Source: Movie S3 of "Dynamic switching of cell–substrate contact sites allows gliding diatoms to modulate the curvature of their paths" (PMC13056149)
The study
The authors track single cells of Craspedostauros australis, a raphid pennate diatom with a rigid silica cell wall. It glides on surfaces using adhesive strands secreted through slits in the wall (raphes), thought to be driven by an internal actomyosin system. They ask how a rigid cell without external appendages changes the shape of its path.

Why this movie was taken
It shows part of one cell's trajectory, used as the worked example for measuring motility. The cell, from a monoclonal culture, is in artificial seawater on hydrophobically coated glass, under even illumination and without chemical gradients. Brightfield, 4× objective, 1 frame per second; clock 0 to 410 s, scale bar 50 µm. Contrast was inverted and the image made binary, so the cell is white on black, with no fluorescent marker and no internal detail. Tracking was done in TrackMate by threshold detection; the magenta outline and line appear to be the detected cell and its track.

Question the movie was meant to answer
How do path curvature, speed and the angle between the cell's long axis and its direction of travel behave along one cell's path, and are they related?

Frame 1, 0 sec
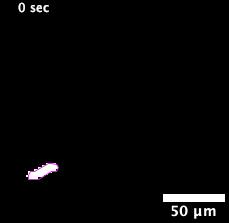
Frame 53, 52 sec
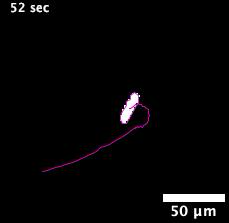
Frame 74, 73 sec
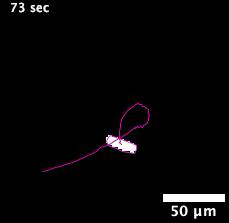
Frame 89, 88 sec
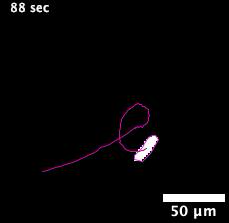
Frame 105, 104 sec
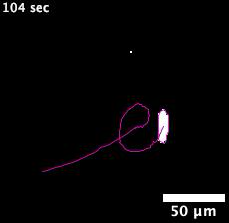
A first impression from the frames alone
Abrupt switch from aligned gliding to a turning state, entered through a stall with no reversal. Seen: the cell glides at about 3.6 µm/s with its axis 6-7° off its path. Within a second or two at about 23 s it nearly stops, and for about 4 s the body keeps tipping. The rigid body then swings about 190° while the centre creeps round a radius of about 10 µm, the axis reaching 45-50° off the path. It stays in a turning regime for the rest of the movie. The stop comes before the sharp swing, so turning did not cause the slowing. Inference: this looks like a discrete change in which raphe half is attached or pulling (both halves to mainly one). A cell with no appendages could then steer by choosing its contact half. Contact is not visible in this movie.

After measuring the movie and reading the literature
Gliding diatom stalls, then swings about leading half
A rigid gliding alga stops for about four seconds, then swings round a point in its leading half and spirals outward; the paper already reports this very event, and explains such turns as the cell lifting one half off the glass.

First, what could not be tested: this movie is binary, so whether this cell lifted one half is unknown.

The observation itself is real, as one event in one cell. The cell glides at 3.6 µm/s, curving gently. At 23 s its steps fall from 4.0 to 0.1-0.6 µm per second, with a net 0.85 µm in four seconds. This is the only such stop in the movie. The frames are not repeats, because the body keeps tilting at 2°/s. From about 28 s it swings at about 9°/s while its centre creeps round a 9 µm radius, 45-61° off its heading; it turns 203° by 53 s and never backs up. The stop leads the fast swing by four to five seconds. The point of the body that does not slip sideways lies half-way along the leading half, so the leading half holds and the trailing half sweeps.

Some of the first reading is too strong. The way in is abrupt but the way out is gradual. A second swing at 66-76 s comes without any stall, so a stall precedes one of two swings in this cell.

Other movies are mixed. In Movie S7, which images contact, the trailing half lifts at 16-17 s, the cell stops by 19 s, tilts slowly, and whips round at about 54-58 s on its leading half. In Movie S5 one stall precedes a swing, but an earlier one ends in renewed straight gliding. In Movie S6 neither of two losses of contact produces a stall followed by a fast swing; the cell keeps moving and turns slowly, though at four seconds per frame, and there the leading half lifts. So the sequence appears in two of three other cells, and is not a rule. Loss of trailing contact remains the best explanation here, about 75%; motor tug-of-war, which the authors suggest for transient stalls, is the main rival.

None of this is new in substance. The source paper uses this cell as its worked example: text and Fig. 2 report slowing and offset rise before the curvature rise, with the back spinning round the leading end, and SI Figs S3 and S12 show the same cell. Fig. 4, SI Fig. S7 and SI Fig. S8 tie curvature to one- or two-branch contact. A study of five other diatoms already lists pivots of partly adhered cells. What I did not find in print is the time lag and the pivot position, which rest on single events in three cells. That the cell chooses its contact half is untested. Low score: confirmed, and already reported.

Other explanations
(1) Tug-of-war between motors or a snagged strand stalls the cell with both halves down; detachment follows: about 18%. For: the paper suggests this for transient stalls; S5 stalled at 38-54 s and then resumed aligned motion; S6 contact losses came without a stall. Against: in S7 contact loss comes just before the stop.
(2) Both halves stay down and only the leading branch pulls (2R1): about 6%. For: the pivot lies about half-way along the leading half, inside the paper's two-branch contact zone and not its terminal 30%. Against: curvature of 0.11 /µm is above the plotted 2R1 predictions; an oblique raphe could shift the apparent pivot.
(3) Tracking or repeated-frame artefact: under 1%.

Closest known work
PMC13056149 (source; opened): same cell, same event, same explanation. Left over: time-resolved lag and pivot position.
PMC11962607 (opened in passages): five other diatoms with Glide, Reverse, Pivot and Stop states; pivot is a partly adhered cell rotating about one end. Differs: other species; no contact imaging timed against a stall in the passages read.
PMC11420354 (opened in passages): myosin movement in the same species; no pivoting in the passages returned.

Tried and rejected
Repeated frames as cause of the stall: rejected. Turn beginning before the stop: not resolved. Stall as a general trigger: rejected, since S3's second swing has none, 1 of 2 S5 stalls gave no swing and 0 of 2 S6 contact losses gave the sequence. Pivot at the apex: not supported (7.4 µm ahead against a half-length of about 13.6 µm), but a joint fit gives 6.7 µm with a constant slip term, so the exact place is model-dependent. First S7 segmentation failed and was replaced by a check, checked by eye in a check. S5 after about 115 s was not used because overlay enlarges the mask.

